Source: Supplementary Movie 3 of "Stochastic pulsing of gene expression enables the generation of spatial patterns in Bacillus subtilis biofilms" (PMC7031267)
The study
The authors use fluorescent reporters and single-cell microscopy to examine the activity of the general stress response sigma factor σB, and its relation to sporulation, in Bacillus subtilis biofilms.

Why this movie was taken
It films a biofilm of a ΔrsbRU 2×rsbQP strain (NCIB 3610 background), which lacks the main environmental stress pathway genes and carries an extra copy of the energy stress pathway genes rsbQ-rsbP. Red is PsigA-RFP, a constitutive reporter; green is PsigB-YFP, a reporter used as a proxy for σB activity. In the paper's live assay, the biofilm grows on MSgg agar against the glass bottom of a dish at 30 °C, so confocal imaging shows a cross-section. Single merged panel; images about 10 min apart. The printed clock is hours:minutes from inoculation, 24:03 to 50:03. Scale bar 10 µm. Which side of the frame is the top (air side) of the biofilm is not labelled.

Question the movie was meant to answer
How does the PsigB-YFP signal behave over time in individual cells of this strain as the biofilm develops?

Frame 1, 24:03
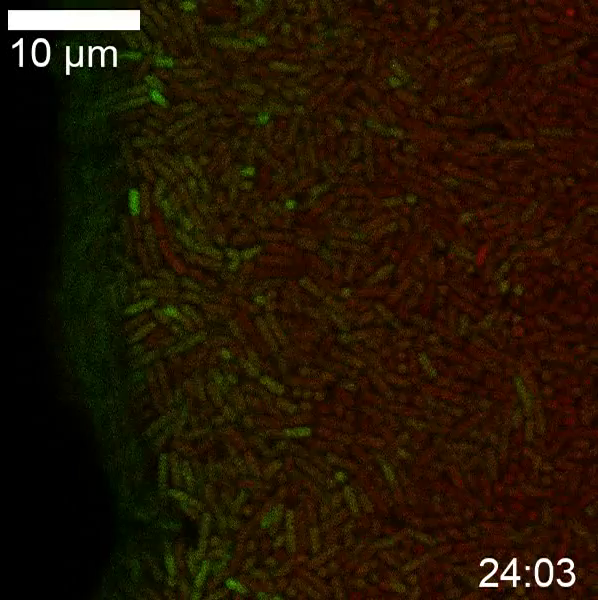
This biofilm is a packed community of rod-shaped *B. subtilis* cells in which each cell sets its own σB activity. Normally the anti-sigma factor RsbW holds σB inactive. When the phosphatases RsbU (environmental stress) or RsbP with its partner RsbQ (energy stress) dephosphorylate RsbV, RsbV captures RsbW and frees σB to transcribe the general stress regulon. σB also drives its own operon, which includes RsbV and RsbW, so feedback can shape its dynamics. Here the environmental branch is missing and rsbQP is duplicated, so the movie asks whether the energy branch alone gives pulses, steady levels or something else in single cells.

At 24:03 the community is already dense, with rods lying in locally aligned groups and small round profiles that are probably rods seen end-on. PsigA-RFP marks cells throughout. σB activity is graded and uneven: many cells near the biofilm's edge carry modest PsigB-YFP, a scattered few are much brighter than their neighbours, and deeper cells are mostly RFP-dominated. Similar neighbours differing this much suggests cell-to-cell variation on top of a local gradient, perhaps in energy or nutrients. YFP haze beyond the resolved cells may be out-of-focus light, so I don't count it as σB activity. One frame cannot separate brief pulses from stable high expression.

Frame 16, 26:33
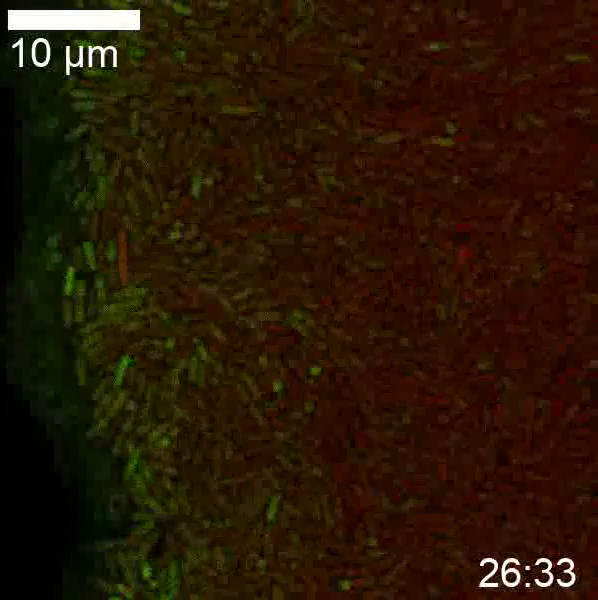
Individual cells are now switching σB activity up and down while most neighbours hold a modest level, so bright PsigB-YFP is at least partly transient. The bright rod at the edge at 24:03 loses about half its YFP over two hours, while PsigA-RFP in the same rod stays level. Below it, a rod beside a strongly PsigA-RFP-marked cell brightens by about 25:23, then dims by 26:03, while other edge rods become bright by 26:03 to 26:33. The RFP-rich cell itself stays low in YFP throughout. This fits pulses: RsbQP activity probably frees σB briefly, feedback amplifies it, then RsbW recaptures it. YFP is usually stable, so the fading may reflect dilution by growth and lag behind σB shut-off. Drift out of the focal plane should have dimmed RFP too, so it is a weak alternative for the first rod.

The visible front also advances about 3.5 µm with rods reorienting. Deep cells move the same way by only about 1.5 µm and edge rods by about 2.5 µm, so the community stretches outward as well as shifting as a whole, which suggests some growth. YFP-positive cells remain concentrated near the advancing edge and the interior stays RFP-dominated, supporting the earlier gradient. Softened detail from about 26:03 limits tracking of dim cells.

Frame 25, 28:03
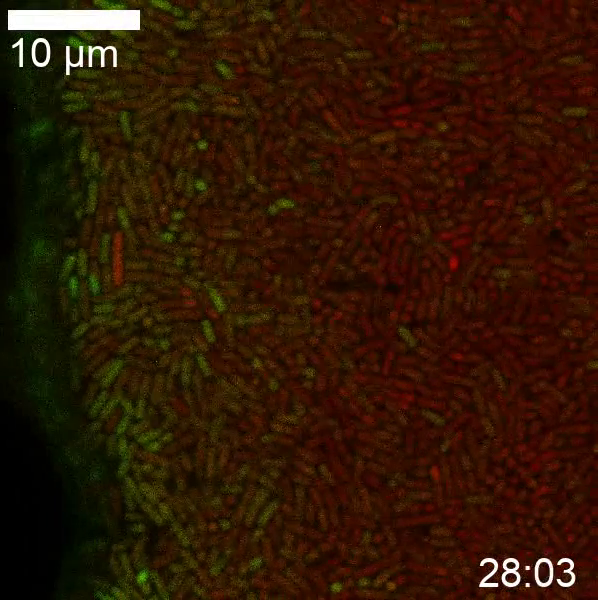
ΣB activity remains a patchwork: most edge cells carry a modest shared level of PsigB-YFP, and single cells rise above it. A chain of rods a few micrometres inside the edge stands out by 27:23 and stays bright to 28:03, though clearer detail helps it show. One bright edge rod below the PsigA-RFP-rich cell fades from about 27:03, losing about a third of its YFP by 28:03. The asynchrony argues against one shared trigger and probably reflects chance differences in RsbV–RsbW balance, on top of the edge-to-interior gradient.

The community has almost stopped expanding. Its edge barely moves, and the PsigA-RFP-rich rod neither visibly lengthens nor divides, still with little YFP. If its neighbours grow as slowly, dilution alone cannot explain the fading. PsigA-RFP in the fading edge rod drops too, by about a fifth, although RFP rises across the community, so some movement out of the focal plane is likely there. Slow dilution could help YFP outlast σB shut-off in the persistent cells. The interior remains RFP-dominated.

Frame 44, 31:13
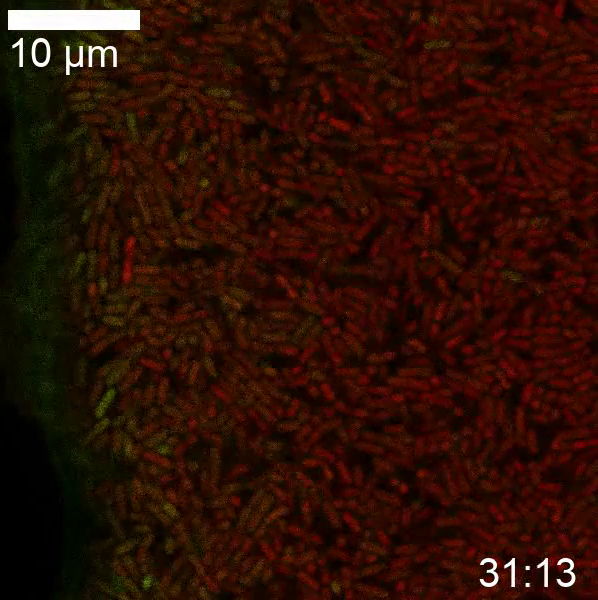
The community's shared σB output is now falling. PsigB-YFP declines gradually in edge cells and scattered interior cells alike, and only a few cells remain bright at 31:13, mainly near the edge. Most bright cells fade without an obvious replacement, so pulse initiation has probably become rarer, perhaps because energy stress has eased or RsbW is holding σB more firmly. PsigA-RFP stays strong and becomes crisper, which weakens my earlier suggestion that drift out of focus explains the fading. Slow dilution or turnover of YFP, YFP-selective bleaching and a change in depth or optical clarity remain possible.

The packing also loosens. From about 28:33 dark spaces open between interior rods and widen, while the outer edge hardly moves. Matrix accumulation, lysis or cell shrinkage could do this, though sharper imaging may exaggerate it. The RFP-rich rod tilts and looks shorter by 31:13, from either division or rotation out of plane.

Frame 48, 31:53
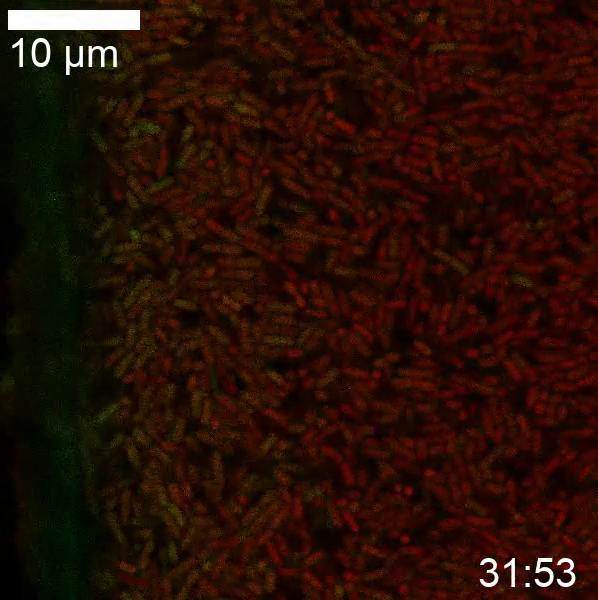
The biofilm's edge layer abruptly rearranges, a mechanical event rather than a burst of σB signalling. Cells hold their places until 31:23. By 31:33 edge rods lie in new orientations, the cell front has retreated about 2 µm along much of its length, and the PsigA-RFP-rich rod is no longer identifiable. Deeper cells shift only slightly, so a stage jump alone does not explain it. Probably a liquid film or matrix moved and pulled or pushed the loosely held outer cells, since haze now fills the formerly dark space outside. Growth is too slow for this, and local tilting out of the focal plane could contribute.

The YFP-positive rods newly seen at the edge were therefore probably carried into view, because ten minutes leaves little time to make and mature YFP. Continuity with earlier edge cells is largely lost. By contrast, a few recognisable interior rods keep their PsigB-YFP throughout, so in these undisturbed cells the reporter changes slowly, and the edge-to-interior gradient survives.

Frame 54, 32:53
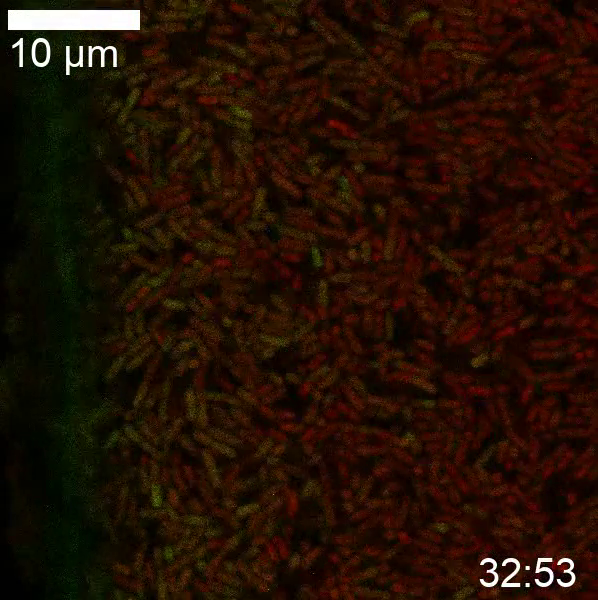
ΣB activity is picking up again, mainly behind the edge. Shared PsigB-YFP rises by roughly a quarter in the deeper layers and about a tenth in the middle zone, where cells had been RFP-dominated, and single cells rise further. One compact cell or close pair in the interior brightens steadily from about 32:03 to 32:53 while staying in place. Its YFP gains far more than its PsigA-RFP, although RFP also rises, so part of this is probably the cell coming into focus. Others nearby emerge between 32:23 and 32:53, and near the edge one rod stands out from about 32:33. The fall in σB output noted up to 31:13 was therefore not a lasting shut-down. Strong new starts remain scattered, as expected if RsbQP activity only occasionally tips individual cells past RsbW's hold.

Some YFP-rich rods in the middle zone appear quickly with little PsigA-RFP, so they may have tilted or moved into the focal plane. A long-recognisable interior rod keeps its YFP, again showing slow reporter loss. PsigA-RFP dims broadly while mean YFP in the edge layer stays level, so that layer's shift toward YFP is relative, from lower RFP expression, bleaching or optical change. The front now holds its position, with only gradual local reshuffling.

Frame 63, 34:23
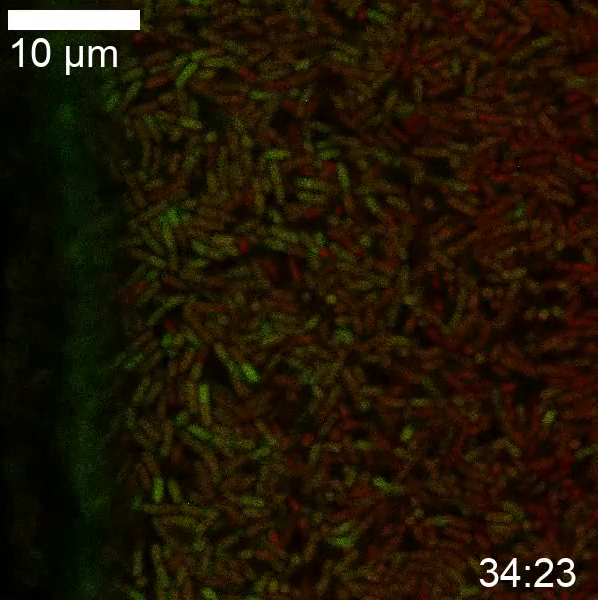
The community's σB output is now rising broadly, with individual high-expressing cells standing on a higher shared baseline. PsigB-YFP increases gradually across the edge and middle zones, and intermediate levels reach deeper into formerly RFP-dominated layers, so the gradient persists but softens. This probably reflects energy stress spreading inward and raising RsbQP activity, while chance RsbV–RsbW differences set which cells go highest.

One middle-zone rod stays in place and brightens from 32:53 to about 33:53, then softens slightly by 34:23. A deeper compact cell also brightens and remains bright, whereas the interior compact pair that rose earlier fades by about 33:43. So high states can last an hour or more, though local movement could explain that loss.

PsigA-RFP keeps dimming while YFP rises, so uniform loss of light cannot explain both. Reduced σA-driven expression, including competition for RNA polymerase, is possible, as is RFP bleaching. The front also recedes by roughly 1–2 µm as cells reshuffle.

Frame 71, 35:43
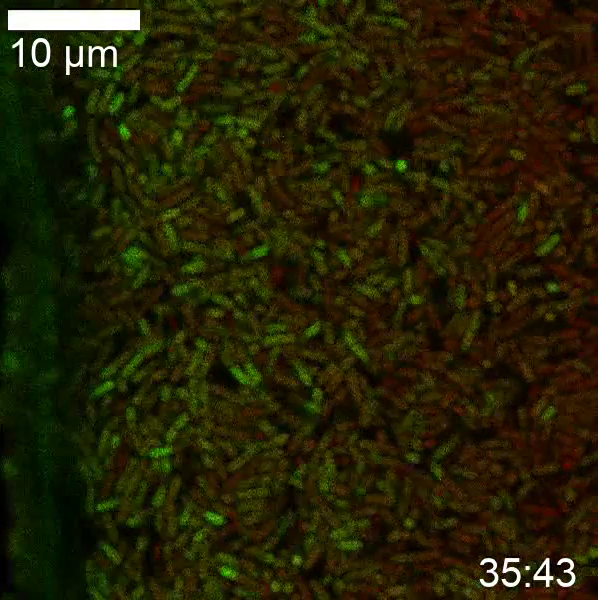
The community's σB output keeps climbing as individual cells gain reporter gradually. Until 35:33 most cells hold their places while the shared PsigB-YFP level rises by about 40% across edge, middle and deeper zones, with PsigA-RFP almost unchanged. One short rod just inside the edge more than doubles its YFP over about 50 minutes, and beside a dark gap one bright rod is joined by a second. Energy stress probably remains high enough for RsbQP to free σB widely, with chance deciding who rises furthest.

At 35:43 the imaged edge suddenly lies roughly 2–3 µm further out and shows many rods in other orientations. Detail blurs and haze brightens over the whole field, including deep layers, although the pair by the gap and a deeper YFP-positive rod remain recognisable. A passing disturbance of the sample or a change of imaged plane is therefore more likely than cells migrating or growing outward, and the extra YFP in this one image should not be read as induction. A compact interior cell that turns bright at this step was already present and moderately YFP-positive, so it probably tilted or moved into focus.

An RFP-rich edge rod fades after 35:03 without gaining YFP, perhaps by tilting away or lysing. PsigA-RFP still dominates only the deepest cells.

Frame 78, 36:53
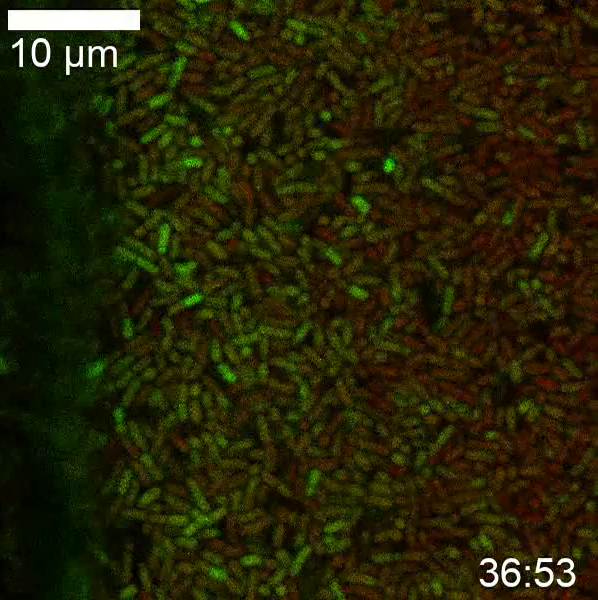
Individual cells start new σB pulses while the community's shared output still climbs, more slowly than before. The front returns about 2 µm between 35:43 and 35:53, and edge rods reappear in nearly the same places and orientations they held at 35:33. The outward shift at 35:43 was therefore a passing disturbance or change of imaged plane, not a lasting rearrangement. Most cells then hold position, so reporter changes can be followed. Shared PsigB-YFP rises about 12–14% in every zone by 36:53, while PsigA-RFP rises only about 3–5%, so most of that gain is not optical.

Near the edge, one upright rod almost doubles its YFP until about 36:33. A short rod below it rises from near the shared level at 35:53 to among the brightest by 36:53, more than doubling while its RFP stays level. Another rod, deeper in, also brightens. These gains over tens of minutes fit RsbQP freeing σB, probably amplified by feedback. Meanwhile a nearby RFP-rich cell stays low in YFP, a middle-zone rod already bright at 35:53 softens slightly, and the compact interior cell stays bright throughout. Neighbours are thus at different phases, with no sign of a common trigger. The deepest cells remain RFP-dominated.

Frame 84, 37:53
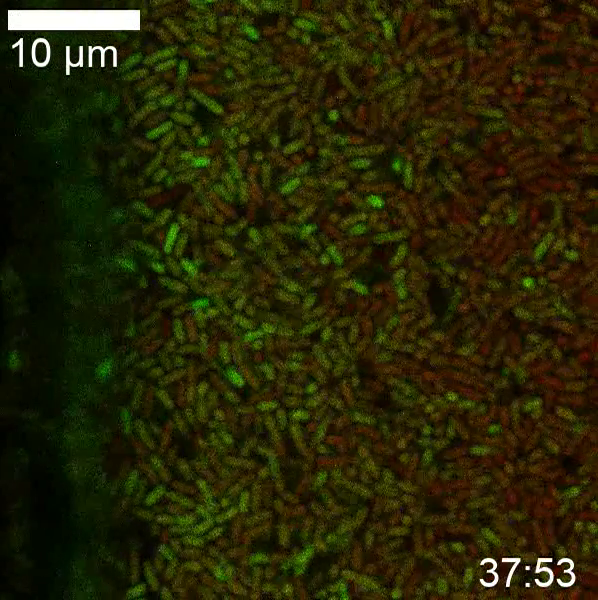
The community's shared σB output is now on a plateau, while individual cells rise and fall out of step beneath it. A middle-zone rod climbs from near the common level to clearly above it by about 37:13 and stays there, probably a fresh start in which RsbQP activity freed σB and feedback amplified it. The compact interior cell that had stayed bright dims progressively, most clearly after 37:13, while a bright rod just deeper than the edge keeps its PsigB-YFP. The dimming cell may have ended its pulse and be slowly losing reporter, but it also shifts, so tilting could contribute. A near-edge rod softens as its visible length shrinks, which suggests rotation more than σB shut-off.

The RFP-rich rod near the edge still stays low in YFP, so sharing a neighbourhood does not make σB respond alike. The front retreats about 1 µm and outer rods reshuffle. The interior gap widens as its adjoining YFP-positive rod fades, perhaps through lysis or movement out of plane.

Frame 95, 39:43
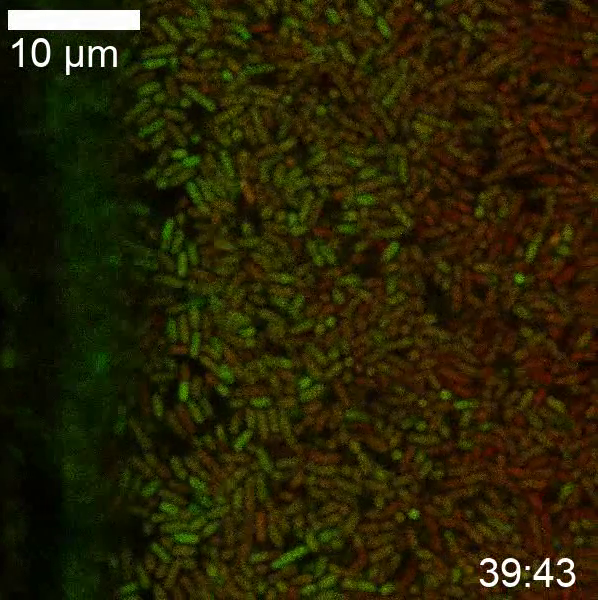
The community is losing its brightest σB states faster than new ones replace them, so the plateau gives way to a mild decline. Shared PsigB-YFP falls by about a tenth, while PsigA-RFP in the middle and deeper zones rises slightly, so a general loss of light does not explain it. The middle-zone rod that had climbed by 37:13 stays bright to about 38:23, then loses about half its YFP by 39:43. A bright short rod near the edge fades back towards the shared level over the interval, and a more upright rod there dims later. RFP in these fading rods falls too, by about a quarter in the middle-zone rod, so tilting contributes. The larger YFP loss fits RsbW recapturing σB followed by slow loss of residual YFP. By contrast, the deep compact cell keeps strong YFP, and a compact cell in the lower interior becomes conspicuous by about 39:23, through induction or movement into focus. High states therefore still end and appear out of step, over a persistent shared level.

The edge layer also loosens. The RFP-rich, YFP-poor rod fades in place and disappears between about 38:13 and 38:43, leaving a dark gap, and further gaps open as neighbours reorient. Lysis could explain this, but tilting out of plane or matrix and liquid movement could too.

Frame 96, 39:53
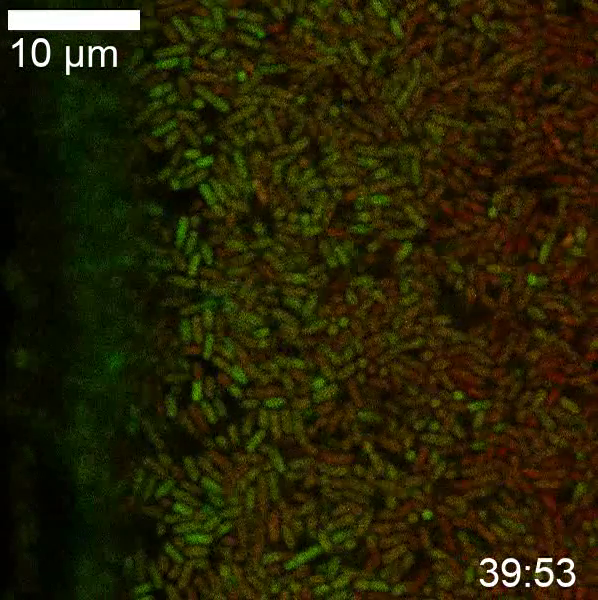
ΣB activity does not visibly change in these ten minutes. Rods at the edge, in the middle zone and in the interior keep their relative PsigB-YFP levels, including the bright edge rods and the compact cell in the lower interior. That fits a reporter that is gained and lost over tens of minutes to hours, and no burst of new starts interrupts the mild decline.

The whole community shifts together by about 1 µm, away from the external haze side, reversing a similar step ten minutes before. Edge rods, deep cells and the haze move by nearly the same amount, and most neighbours keep their spacing and orientation. Such block movements have recurred through the recording and differ from the edge rearrangement at 31:33, when deep cells barely moved. It is probably a displacement of the sample or stage, so the apparent retreat of the front is neither shrinkage nor cell loss. A few deep cells look altered, with the deep compact cell less sharply defined, but a slight change of focal depth could explain this without σB shut-off.

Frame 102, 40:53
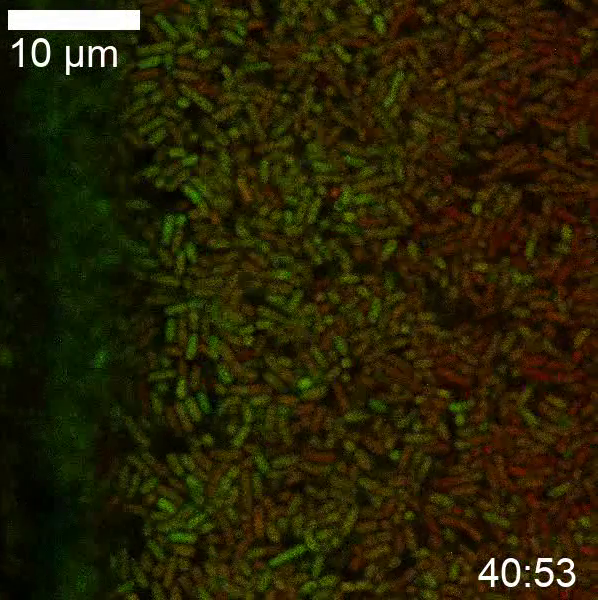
The slow decline in σB output continues, with high states still ending and starting in single cells. A short middle-zone rod rises from near the shared PsigB-YFP level to stand out by about 40:23 to 40:33, then softens by 40:53. A brief RsbQP-driven release of σB could explain the rise, but so quick a reversal is unlikely to be YFP loss alone, so the rod probably also tilted. The compact cell closer to the edge stays bright while its neighbours reorient around it. The lower-interior cell that became conspicuous by 39:23 is inconspicuous again by 40:23, which now favours passage through the focal plane over induction. A compact, RFP-rich, YFP-poor profile emerges in the middle zone by 40:33, so not all cells there share the σB response.

Edge, deep cells and haze shift together about 1 µm back toward the haze, mostly after 40:43, supporting sample or stage displacement at 39:53. The edge-to-interior gradient persists.

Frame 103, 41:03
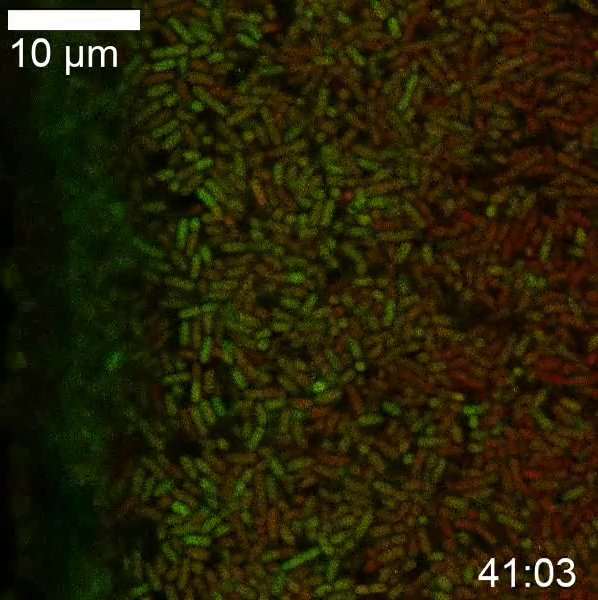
ΣB activity does not visibly change in these ten minutes. The same cells stand out after the step as before it. The compact bright cell in the middle zone, the paired edge rods and a few YFP-positive rods deep in the interior keep PsigB-YFP well above their neighbours, while the compact RFP-rich cell nearby stays low. Neighbouring cells therefore hold distinct σB reporter states, consistent with YFP lasting longer than this interval, although that does not show whether σB itself is still free in the bright ones.

The community again moves as one block, about 1 µm away from the haze, with edge rods, deep cells and haze keeping their spacing. It reverses the step just before 40:53 and is one of many such back-and-forth movements in the recording, so sample or stage displacement is more likely than biofilm growth or shrinkage. Some rods also look crisper, probably from a small focus change, so a slightly stronger YFP in them should not be read as new induction.

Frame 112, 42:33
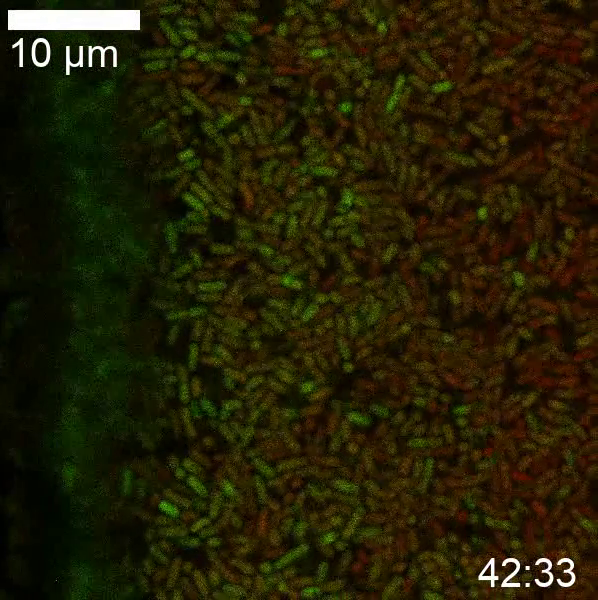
Single cells are still entering and leaving high σB reporter states out of step, over a slowly dimming community. A short rod in the lower middle zone gains PsigB-YFP from about 41:33 and stands out by 42:33, while the compact bright cell less than 5 µm away fades progressively, mostly after 41:43. Both remain traceable, so RsbQP-driven release of σB in one and reporter loss after RsbW recapture in the other are plausible, though tilting could contribute to the fade. A compact middle-zone cell nearer the edge keeps its YFP throughout. Two YFP-bright cells first evident around 42:23 in the upper middle zone appear too quickly to distinguish induction from movement into focus.

The RFP-rich, YFP-poor cell vanishes between 41:23 and 41:33, and an RFP-rich rod beside the fading cell is gone by 42:23. A dark space also opens just behind the edge at 42:33 as nearby paired rods blur and rearrange. Lysis is possible, but tilting or matrix movement would look similar.

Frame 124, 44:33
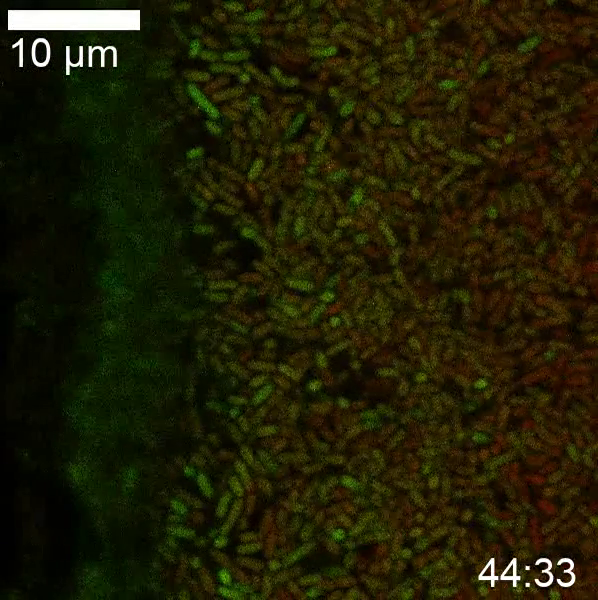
Single cells still start σB pulses independently while the community's shared output drifts down slightly and then levels off. A long rod at the upper edge, near the common level at 42:33, gains PsigB-YFP steadily from about 43:13 and is among the brightest cells by 44:33. Its YFP doubles while its PsigA-RFP stays level, and it keeps its place, orientation and length, so RsbQP-driven σB release is more likely than tilting. Over the same period a YFP-rich rod in the upper middle zone fades between about 43:13 and 43:53, and the short rod that rose before 42:33 also weakens. Reporter loss after RsbW recapture is possible, but so is rotation out of focus. Shared YFP falls by about a tenth near the edge and less in the middle zone, but not in the deeper layers. In the middle zone PsigA-RFP falls by the same fraction, so that part is probably bleaching or optical change.

The dark space behind the edge widens, most clearly from 43:33, as rods around it shift and thin out. The adjacent front recedes roughly 2 µm and the haze follows, while traceable deeper cells move much less. This is local loosening rather than stage displacement, perhaps from liquid or matrix movement, with lysis unproven.

